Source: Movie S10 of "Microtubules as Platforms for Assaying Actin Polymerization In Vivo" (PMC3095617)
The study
The authors fuse proteins that may drive actin filament assembly to a microtubule-binding domain (MBD, from the C-terminus of human MAP4), express them in cultured cells, and examine whether actin or the Arp2/3 complex is found with the fusion protein.

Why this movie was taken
It tests full-length mouse cortactin (Cttn), which can bind actin filaments and the Arp2/3 complex. A live cell, apparently a B16-F1 mouse melanoma cell (the line described in the methods), co-expresses EGFP-MBD-cortactin and mCherry-p16B, a tagged Arp2/3 complex subunit. Two greyscale epifluorescence panels show the same cell region side by side: left, MBD-Cttn; right, p16B. Brighter means more of the tagged protein. Only part of the cell is in view. There are 60 frames; the printed clock shows no number in the first frame and reads 590 s in the last, so the interval is probably 10 s. Scale bar 10 µm.

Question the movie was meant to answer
Where are MBD-cortactin and p16B located over time, and how do their distributions compare?

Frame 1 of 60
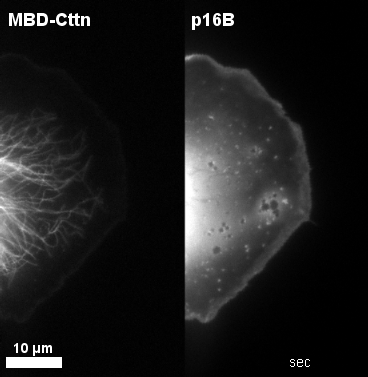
The cell is spread with a broad lamellipodium, where Arp2/3 complex normally nucleates branched actin filaments, downstream of Rac and WAVE, whose growth pushes the membrane outward. Cortactin binds both Arp2/3, through its acidic N-terminus, and actin filaments, through its central repeats, and is thought to stabilise branches. Fusing it to MAP4's microtubule-binding domain moves it to a place that normally lacks branched actin, testing whether cortactin alone can bring Arp2/3 there.

The relocation has worked: MBD-cortactin decorates a dense, curving microtubule array that radiates from the cell interior and mostly stops several micrometres short of the edge. A weak rim of the fusion also marks the periphery, so some of it probably still binds lamellipodial actin or Arp2/3.

Arp2/3 keeps a different distribution. p16B forms a continuous band along the lamellipodium and scattered puncta, probably endocytic or vesicle-associated actin sites; some cluster around round, p16B-excluding bodies, likely vacuoles or macropinosomes. The strong haze toward the cell centre fits soluble complex in thicker cytoplasm. No bright microtubule-like network appears in p16B, so at this moment cortactin is not visibly concentrating Arp2/3 on microtubules, although the haze could hide weak recruitment centrally.

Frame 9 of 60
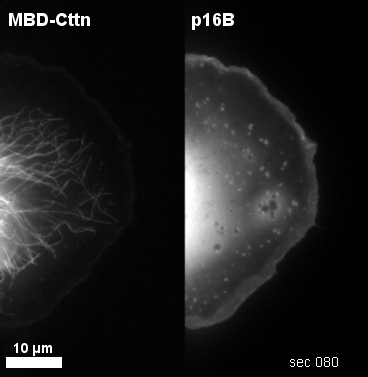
The lamellipodium is pushing outward, so Arp2/3-driven actin assembly remains active at the membrane despite the cortactin fusion on microtubules. Over 80 s the outer and lower margins advance roughly 1–2 µm, locally and unevenly, while the p16B band stays at the moving front. That is expected if Arp2/3 is incorporated into new branches at the edge as older network is left behind and disassembled.

The microtubules are dynamic too: one now extends almost to the lamellipodium, probably by plus-end growth. No p16B line accompanies it, even in this thin cytoplasm with little haze, which strengthens the case against strong Arp2/3 recruitment by cortactin.

The p16B puncta turn over within tens of seconds, consistent with short-lived endocytic or vesicle-associated actin assembly. A few faint MBD-cortactin spots seem to coincide with them near the periphery, suggesting that some fusion protein goes to existing Arp2/3 sites. Around the persistent vacuole-like cluster, individual puncta also come and go within a diffuse halo, but they stay about as numerous (roughly 13–16), so Arp2/3 assembly beside these bodies is renewed rather than lost.

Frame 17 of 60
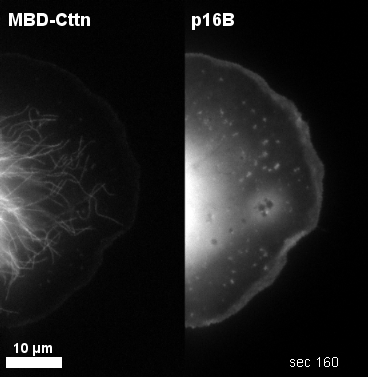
Arp2/3-driven protrusion continues but becomes more uneven. The upper outer margin advances about 1 µm, and a brief p16B-rich spike there, probably a small ruffle, merges into the smooth lamellipodium within tens of seconds. Below it, the edge stalls and indents slightly, with a narrower, brighter p16B band, perhaps because the network is compacted or folded.

The microtubules do not advance with the membrane. The one that had nearly reached the edge still ends there but has become sharply kinked, and others look wavier, probably buckled by retrograde actin flow or motor forces. Its straight neighbour loses its outer 4 µm or so between 110 and 120 s, as expected of plus-end catastrophe, so cortactin coating has not stopped microtubules from shortening. The remaining cortactin-coated microtubules still have no matching bright p16B lines.

By contrast, most p16B puncta lying away from microtubules now have a faint MBD-cortactin spot, including newly formed bright ones. This strengthens the earlier suggestion that the fusion can join existing Arp2/3–actin sites without visibly relocating the complex to microtubules. The p16B-excluding bodies look smaller and their surrounding puncta sparser, but both proteins blur abruptly at 130 s, so a focus shift explains this better than shrinkage or loss of Arp2/3.

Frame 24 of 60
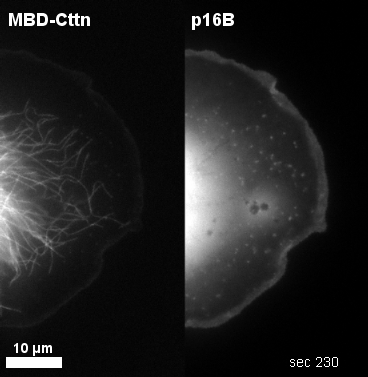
Arp2/3-driven assembly now reshapes the margin in separate lobes. The outer edge advances by about 1 µm, drawing out a corner above the stalled indentation, which deepens from about 1 to 2 µm. At the upper margin, p16B first brightens in a focus at about 200 s and shifts along the edge; by 230 s a lobe bulges out beside it with a bright crease at its base, probably a local burst of protrusion folding the lamellipodium. MBD-cortactin rises faintly at the same crease, so either it joins dense branched actin there or the fold is simply thicker.

The microtubule near the edge grows about 2 µm in the first 20–30 s, then holds its tip against the lamellipodium at the new corner. A neighbour below extends several micrometres outward to cross its path. Neither gains a p16B line, so even newly grown, cortactin-coated microtubule carries no visible Arp2/3 enrichment.

The p16B puncta keep turning over. The p16B-excluding bodies now appear as two distinct round profiles, which favours persistence over progressive shrinkage; fusion is possible but unproven.

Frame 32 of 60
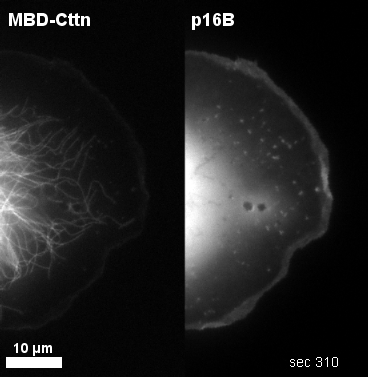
The lamellipodium shifts from a localized burst to protrusive activity that travels sideways. The upper p16B-rich lobe moves about 5 µm along the margin away from the stalled indentation within 80 s, flattening into a rough, ruffled stretch. Such movement would fit Rac–WAVE activation spreading laterally, rather than a fixed fold. A second lobe bulges from the outer margin at about 260–270 s, and p16B then brightens in a narrow streak behind it by 310 s, perhaps where the network thickens or folds. The corner rounds off and the indentation becomes shallower.

The microtubule facing the corner keeps its tip near the advancing band but is now bent, as expected for a filament under compression. It still has no p16B line. By contrast, MBD-cortactin spots match several outer p16B puncta, including one just behind the second lobe, supporting recruitment of cortactin to existing Arp2/3 sites.

The two p16B-excluding bodies have separated, arguing against fusion. MBD-cortactin now outlines them, either as wrapping microtubules or at their membranes.

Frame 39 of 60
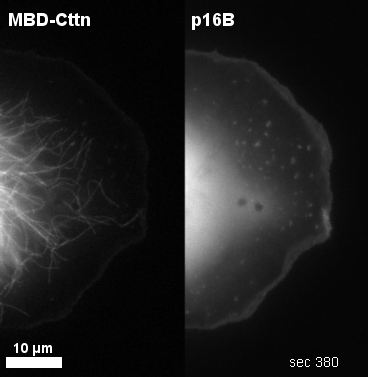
A zone of dense Arp2/3-containing network travels along the outer lamellipodium toward the corner. The p16B-rich streak shifts about 7–8 µm in 70 s, breaking into speckles on the way and condensing at the corner by 360–370 s, while the edge it leaves becomes a thinner, straighter band. It could be a lateral wave of Rac–WAVE activity or a moving fold. The upper ruffled stretch has smoothed, leaving only a small spike, so these bursts are transient.

The microtubule facing the corner grows roughly 2 µm into the lamellipodium, its end curving to meet the p16B-rich streak. That streak follows the cell edge, and the microtubule shaft behind it remains free of p16B, so this overlap looks like growth into existing Arp2/3 rather than recruitment.

Faint MBD-cortactin spots match roughly two-thirds of the p16B puncta away from microtubules, so the fusion keeps joining Arp2/3–actin sites throughout the periphery. The p16B-excluding bodies persist separately; their softer outlines coincide with a slight blur and a flatter p16B contrast in this one frame, so they need not mean a change in the bodies.

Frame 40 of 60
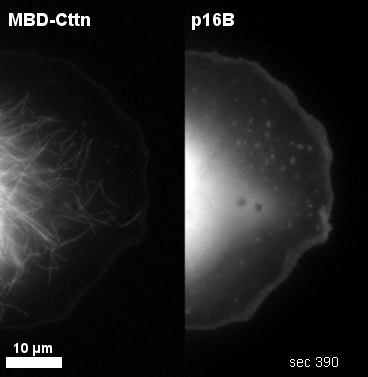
Arp2/3–actin at the corner begins to relax from its condensed state within 10 s. The p16B-rich streak becomes some 10% dimmer and broader, and its inner end lies about half a micrometre farther from the edge. The network is probably flowing rearward and losing Arp2/3, or a fold is opening. The microtubule tip that meets it stays in place, and its shaft still has no p16B line, so the streak changes independently of the cortactin-coated microtubule.

The peripheral Arp2/3 puncta turn over individually and largely in place: some fade, others brighten, and a few new ones appear between the older ones and the edge. This asynchrony fits separate short-lived endocytic or vesicle-associated actin sites, with no sign that microtubules direct them.

The central p16B haze looks stronger than at 380 s only because p16B contrast was flattened in that single frame; it is back near its 370 s level. It therefore gives no sign that Arp2/3 has moved onto the central microtubules, although it could still hide weak recruitment there.

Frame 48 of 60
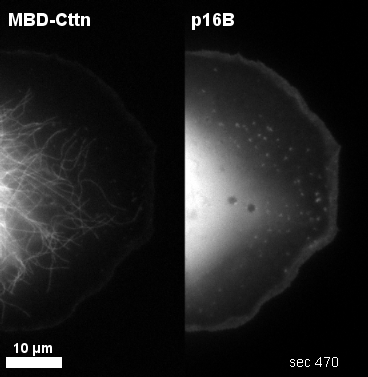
Arp2/3-driven protrusion is broad again, carrying the outer edge forward by roughly 1 µm, and by up to 1.7 µm where it draws out a second corner above the first. The p16B streak at the lower corner disperses within about 10 s. The p16B-rich zone then lies along the flank below, where the indentation fills in, as if protrusive activity or a fold had passed around the corner.

The membrane leaves the microtubules behind. The one that touched the corner keeps its tip roughly in place, now about 2 µm from the edge, and a sharply zigzagged neighbour relaxes into a smooth arc, probably as compression eases. Neither carries a p16B line. The central p16B haze brightens gradually but stays diffuse, more like thicker cytoplasm moving into the field behind the front than recruitment to the microtubules there.

Puncta turn over and many now lie near the advancing edge. A bright pair there has matching MBD-cortactin spots, again fitting cortactin joining Arp2/3–actin sites. The p16B-excluding bodies drift about 1.5 µm inward.

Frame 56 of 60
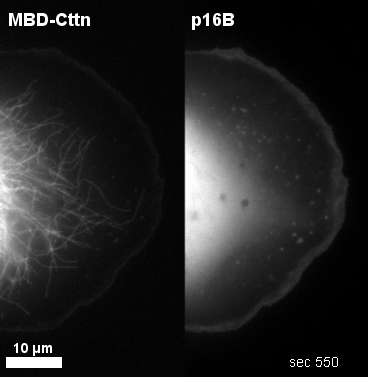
Arp2/3-driven protrusion now rounds the front: the straight edge between the two corners bulges out by about 1.5–2 µm and absorbs both. Actin assembly has probably become more even across this arc, although a small lobe still widens the p16B band at the upper margin.

Several microtubules grow behind it. The one trailing the lamellipodium lengthens by about 2.5 µm up to 540 s and then pauses, its end running roughly parallel to the edge and about 3 µm behind it. Its curved neighbour extends by about 1 µm. Both still lack a p16B line in this thin cytoplasm.

The bright puncta pair near the edge disperses, and a new bright cluster forms by 540 s near the lower flank. MBD-cortactin marks this cluster and several single puncta away from any visible microtubule, so cortactin repeatedly joins Arp2/3 sites without recruiting visible complex to microtubules.

The p16B-excluding bodies continue inward by about 1.5 µm; a third becomes visible, either moving into focus or newly formed.

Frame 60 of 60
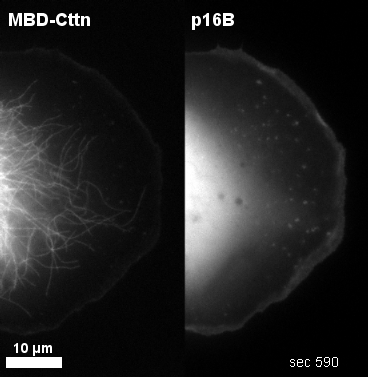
Arp2/3-driven protrusion again varies along the front. The rounded arc flattens as its small outermost corner disappears, while the margin on either side advances by about 0.5–1 µm. This leaves a straighter stretch with a shoulder at its upper end, so the earlier evening-out was short-lived. Beside that shoulder, p16B brightens into a narrow streak by 580–590 s, probably a ruffle or compacted network, and the band widens on the lower flank.

The trailing microtubule lengthens by only about half a micrometre, while a neighbour gains 1–2 µm; neither acquires a p16B line.

The bright puncta cluster disperses by 560 s and another forms nearer the edge by 580 s. Several MBD-cortactin spots match p16B puncta, including one in the upper periphery far from any visible microtubule.

Through the final frame, then, cortactin joins existing Arp2/3 sites but does not visibly draw the complex onto microtubules. Weak recruitment beneath the central haze remains untested. The largest p16B-excluding body drifts about 1 µm farther inward.

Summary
Arp2/3 complex normally nucleates branched actin beneath the plasma membrane, and cortactin can bind both Arp2/3 and filaments. Here the MBD holds most of the cortactin on microtubules throughout the 590 s. The lamellipodium still works: a continuous p16B band follows the margin as the outer edge advances by about 6 µm. Protrusion is uneven. The lower flank indents by 160 s and most deeply, about 2 µm, at 230–250 s; p16B-rich lobes travel sideways from roughly 230 to 380 s. The indentation then fills in, and the front rounds by about 550 s before partly flattening. Microtubules grow, shorten, bend and straighten behind the margin, and one touches the corner at about 380 s. Puncta of p16B, probably endocytic or vesicle-associated actin sites, turn over within tens of seconds, and faint MBD-cortactin spots join most of those away from microtubules. Round, p16B-excluding bodies move toward the cell centre.

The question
MBD-cortactin is mainly on microtubules, with a weak rim at the lamellipodium and faint peripheral spots. p16B is in the lamellipodium, in puncta and in a diffuse central haze. The two overlap at the rim and at puncta (frames 17, 39, 48 and 60), but isolated cortactin-coated microtubules in thin cytoplasm have no p16B line (frames 17, 48 and 60): p16B there exceeds its surroundings by only about 0.4%, against about 7% on microtubules carrying MBD-VVCA in the study's Movie S2. In frame 39 a tip merely meets a p16B streak at the edge. With MBD alone (Movie S4) there is no rim, and spots at p16B puncta are no more frequent than chance, so both overlaps depend on cortactin. Cortactin therefore appears to join existing Arp2/3 sites rather than bring the complex to microtubules, which fits other work in which it stabilises branches and is not required to activate Arp2/3 (PMC10613254). The movie answers clearly for the periphery but only partly overall, because the haze could hide weak central recruitment. Actin was not imaged in this cell.

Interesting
1. Two p16B-excluding bodies emerge from a cluster, move apart from about 1.6 to 4 µm between 230 and 520 s, and travel inward at roughly 1 µm per minute. They could be maturing macropinosomes. The movement is clear but the identity is not, and the apparent shrinkage and loss of nearby puncta at 120–150 s coincides with a loss of focus. Fluorescent dextran, with Rab5 and Rab7 markers, would test this.

2. Dense p16B zones move several micrometres along the margin, the first away from the corner (frames 24–32) and the second toward it (frames 32–39), perhaps as lateral waves of Rac–WAVE activity. The movement is clear, but its cause is uncertain because a travelling membrane fold could look similar. Imaging WAVE or a Rac sensor alongside a membrane marker in three dimensions would separate these.

3. MBD-cortactin reaches puncta away from visible microtubules despite its tether, so some fusion may be free to bind local partners. MBD alone does not do this, and the N-terminal fragment (Cttn 1–84, Movie S12) does so only weakly. That argues against simple signal bleed-through and suggests that the actin-binding repeats or SH3 domain contribute, although each construct was compared in a single cell. Single-label cells, and mutants of cortactin's Arp2/3-, actin- or SH3-binding regions with clathrin or dynamin markers, would identify what recruits it.

